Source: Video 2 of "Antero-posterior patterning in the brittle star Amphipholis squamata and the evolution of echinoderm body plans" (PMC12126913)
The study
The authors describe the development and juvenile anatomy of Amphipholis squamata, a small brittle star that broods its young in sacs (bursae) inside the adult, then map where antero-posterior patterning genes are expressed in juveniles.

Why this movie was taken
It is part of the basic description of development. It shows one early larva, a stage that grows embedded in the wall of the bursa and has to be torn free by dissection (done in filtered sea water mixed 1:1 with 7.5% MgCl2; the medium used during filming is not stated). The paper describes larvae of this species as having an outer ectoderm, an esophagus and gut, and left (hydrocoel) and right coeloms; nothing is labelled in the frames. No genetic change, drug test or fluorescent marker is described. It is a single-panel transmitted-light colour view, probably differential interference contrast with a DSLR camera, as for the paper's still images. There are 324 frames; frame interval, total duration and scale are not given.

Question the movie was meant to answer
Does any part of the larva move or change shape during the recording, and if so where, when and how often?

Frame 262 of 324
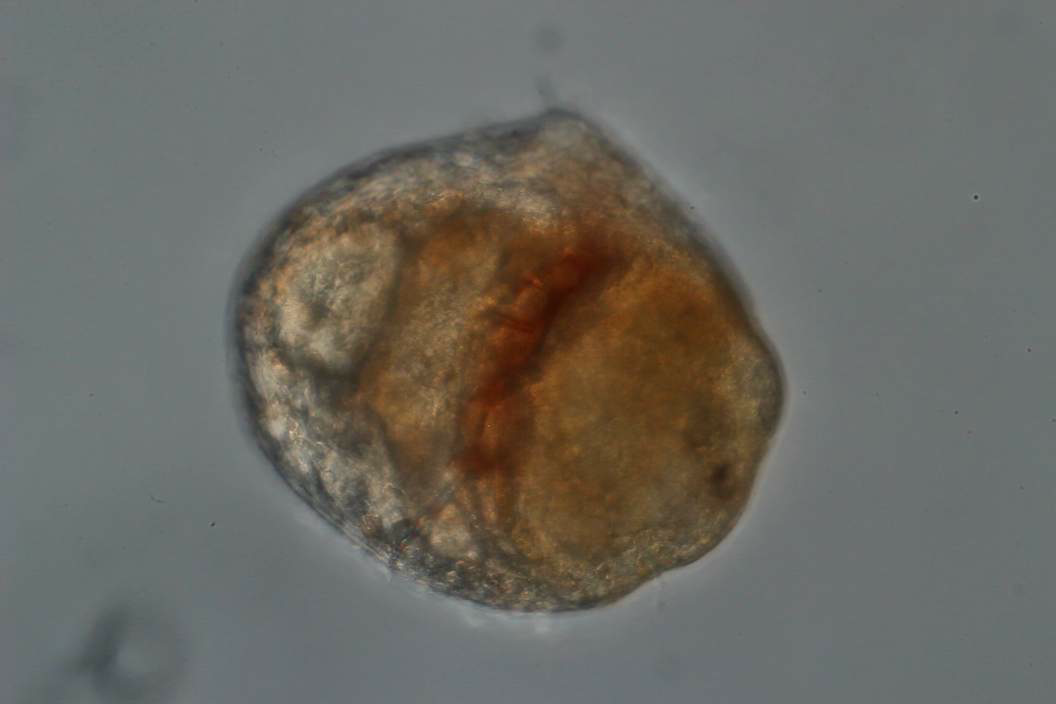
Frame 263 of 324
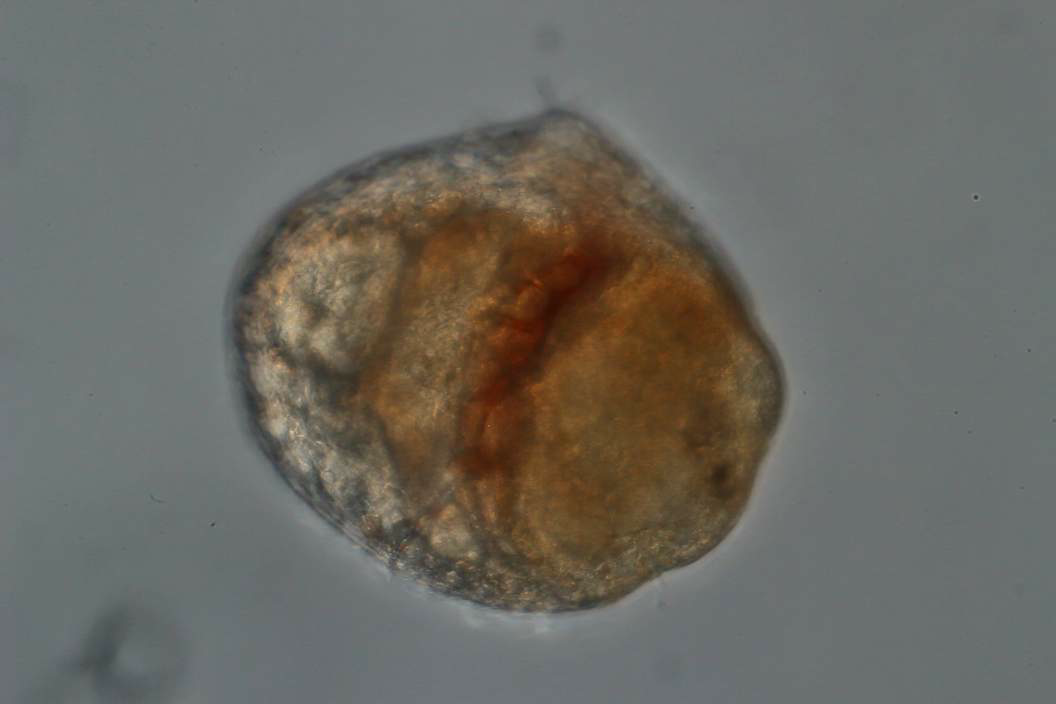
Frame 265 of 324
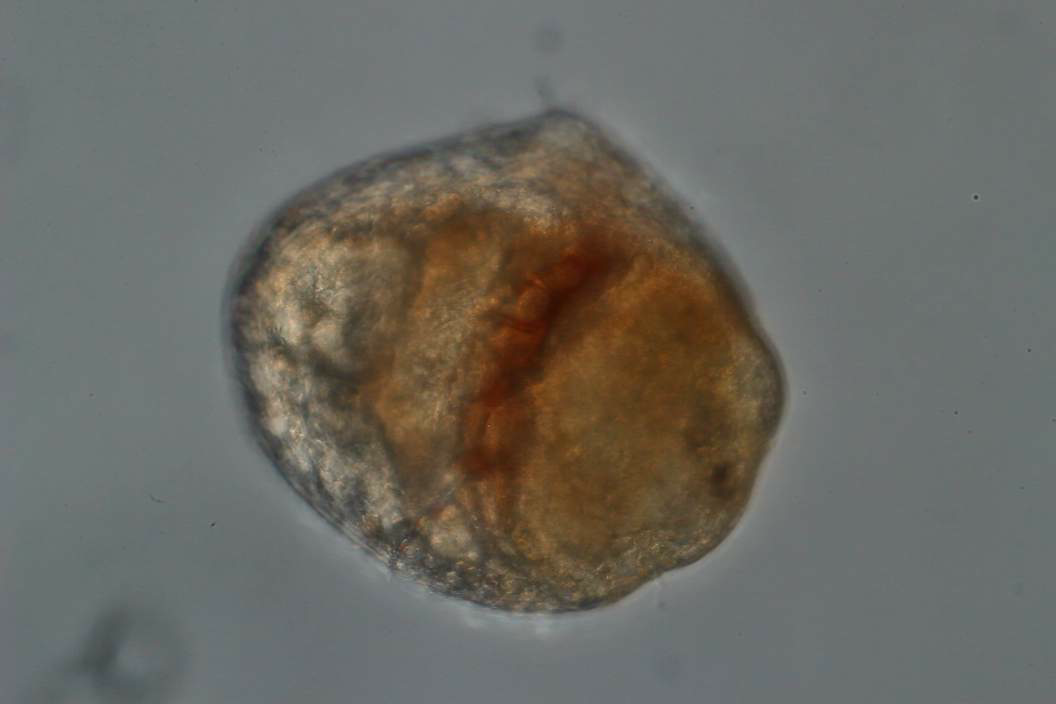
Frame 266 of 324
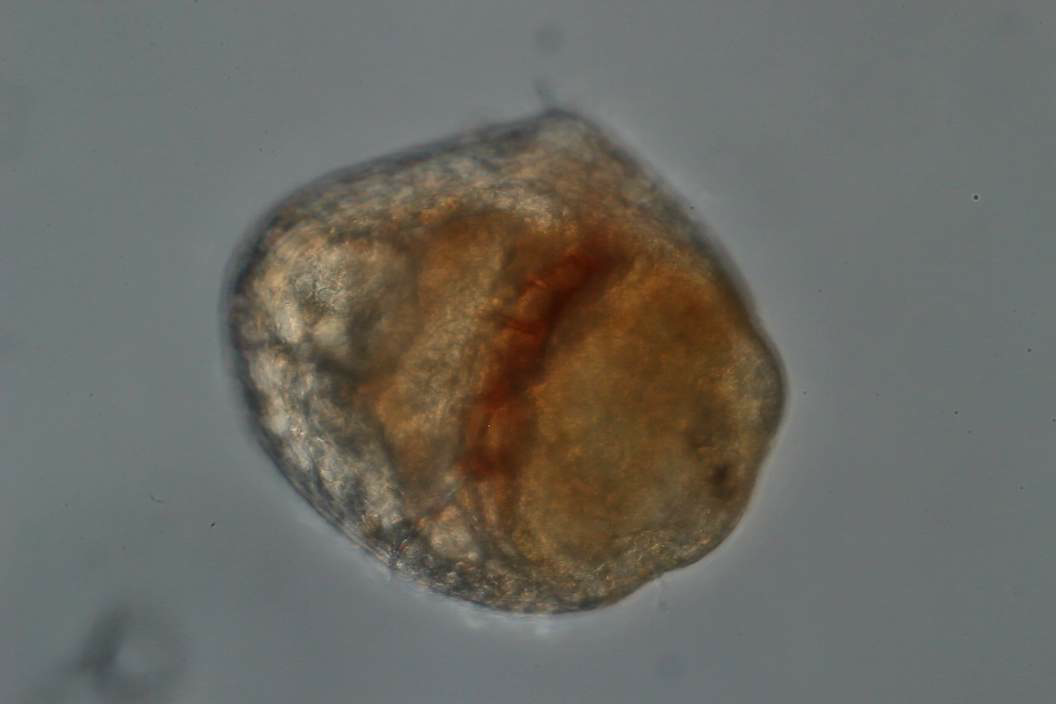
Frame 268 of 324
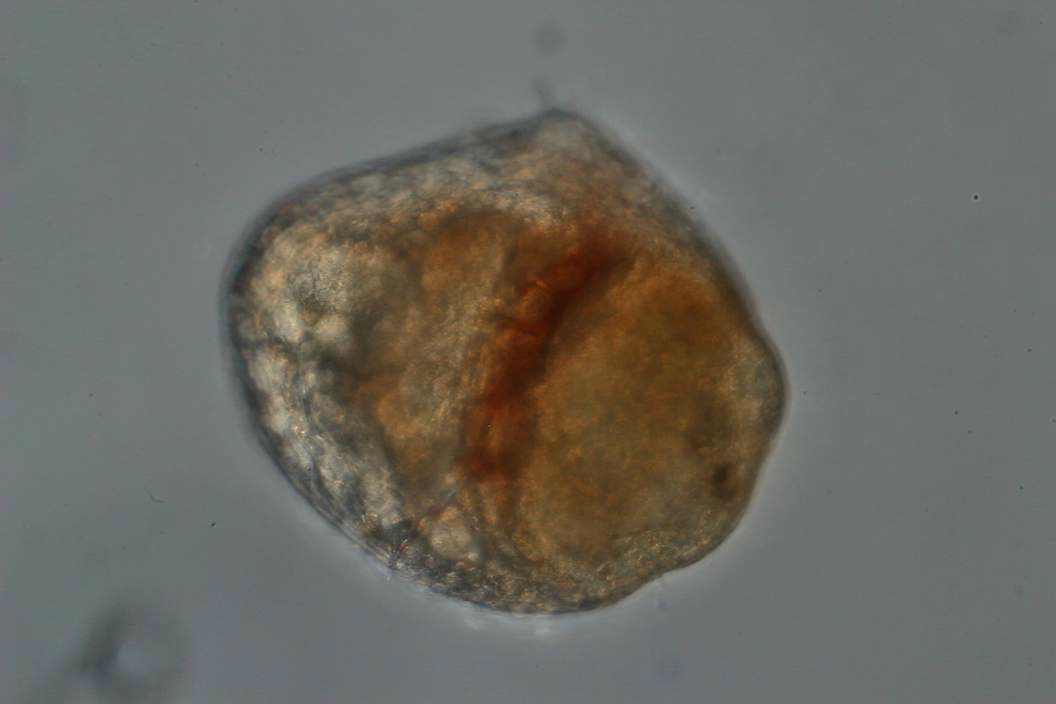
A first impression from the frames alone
An internal organ contracts strongly, reshapes much of the body and then largely recovers. Seen: the sac rests, shortens along its long axis by about a quarter within about eight frames, becomes round with a small cleft-like cavity, then lengthens again. The ectoderm bulges, and the tan tissue and pigmented band are pushed away by an amount that falls with distance. Inference: working contractile cells lie in or around the sac wall, because growth would not reverse and cilia would not reshape a thick wall. This is notable because the larva grows embedded in maternal tissue, where swallowing or fluid pumping would not be taken for granted. The background mentions no contractile organ.

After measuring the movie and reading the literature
Brooded brittle-star larva's gullet contracts, already reported
In the one larva filmed, a pale internal sac contracts hard once and then mostly relaxes; the source paper already identifies this as a muscular contraction of the larva's gullet.

The tests that would prove muscle, staining or blocking it in larvae, cannot be run on this movie. The sample is one larva, outside its parent, with no time base or scale.

Within those limits the observation holds. The larva is nearly still until frame 261, when the pale thick-walled sac at one end contracts. Image change in that region rises from 1.9 to 7.2 grey levels while the background stays at about 0.5. The sac shortens by 23-28% on three of three parallel lines, reaching its minimum about ten frames later. By the last frame it has regained about 88% of the lost length. The first reader's 'about a quarter' and 'largely recovers' are right; eight frames is slightly short. The sac rounds up and a cleft appears in it.

Neighbouring tissue moves as described. The outer wall beside the sac bulges by about 16 px. Displacement at frame 268 falls from about 12.6 px at the sac wall to 3.3 px at the pigmented band and 0.4 px at the far end; the tan tissue between them gave unstable values. Debris outside the larva stays put. So the half nearest the sac is reshaped, rather than much of the body.

One measurement limits the story. An earlier event at frames 129-142 gives about a fifth of the image change, yet the sac does not shorten measurably, and its inner wall moves only about 0.65 px. The authors count two contractions; these pixels show one clear one and one faint movement.

The cause is inferred. A localised, fast-rising, slowly recovering squeeze fits muscle, and does not fit growth, focus change or passive flow. A disturbance that set off the muscle is not excluded. The paper's muscle stains are of juveniles; in early juveniles it reports myosin in the esophageal lining.

The source paper settles identity and novelty. It states that the larval esophagus 'underwent muscular contractions', citing this movie, and the legend says the video shows 'two muscular contractions of the esophagus'. Its Fig. 1G-H label a matching pale oval with a slit lumen as esophagus. The behaviour is also of a known kind: echinoderm larvae have circumesophageal muscles that enable swallowing, and sea urchin larvae swallow at least once a minute.

What is left is measurement: size, time course, inequality of the two events and displacement of neighbours. Whether the squeeze swallows maternal fluid is untested; maternal feeding in this species makes it plausible. The finding is real, its interpretation is supported, and it is already in the source paper, so it scores low.

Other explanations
Touch, flow or stage movement moving the sac passively: about 2%. For: the larva was torn free by dissection; filming conditions are not stated. Against: debris moves 0.10 px or less, and motion begins in and is largest at the sac. A disturbance that triggered muscle is not excluded.
Focus change or edited frames: under 1%. For: part of the sac softens at 266-270, and a slow drift precedes the event. Against: no repeated frames, steady background, and both borders move inward on 3 of 3 lines.
Hydrocoel or another coelom: about 3%. For: it is also a pale pouch near this end. Against: form and position match the esophagus in Fig. 1G, and the authors name the esophagus.
Ectoderm or whole-body contraction: about 1%. Against: the ectoderm bulges outward beside the sac while the far end moves about 0.4 px.

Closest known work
PMC12126913 (opened): the same movie, event, organ and muscle reading. Only the measurements are left as new.
PMC5341096 (passages opened): control sea urchin larvae swallow at least once a minute, and lowering troponin-I, present in the esophageal muscles, reduces swallowing. Same kind of behaviour; a feeding larva with a molecular test.
PMC4175510 (passages opened): echinoderm larvae have circumesophageal muscles that enable swallowing; sea urchin development, no brooded brittle star.
PMC11659680 (passages opened): A. squamata has a vestigial ophiopluteus stage and maternally fed young; material in the juvenile gut is likely taken in by mouth. No larval contraction in the passages read.
PMC5098176 (passages opened): late A. squamata embryos lie with mouth and arms against the bursal wall. No contraction in the passages read.
Fell 1946, the classic embryology, could not be read here.

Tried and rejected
Rejected: stage or flow movement (debris correlation); splice, repeat or exposure change. Optical flow was rejected for distant motion and replaced with windowed correlation. The single clipped length line was replaced with three unclipped lines. My earlier statement that the first event bulged the ectoderm by 2 px is withdrawn as unconfirmed. Five of the searches returned no other report of contraction in this species' larva.

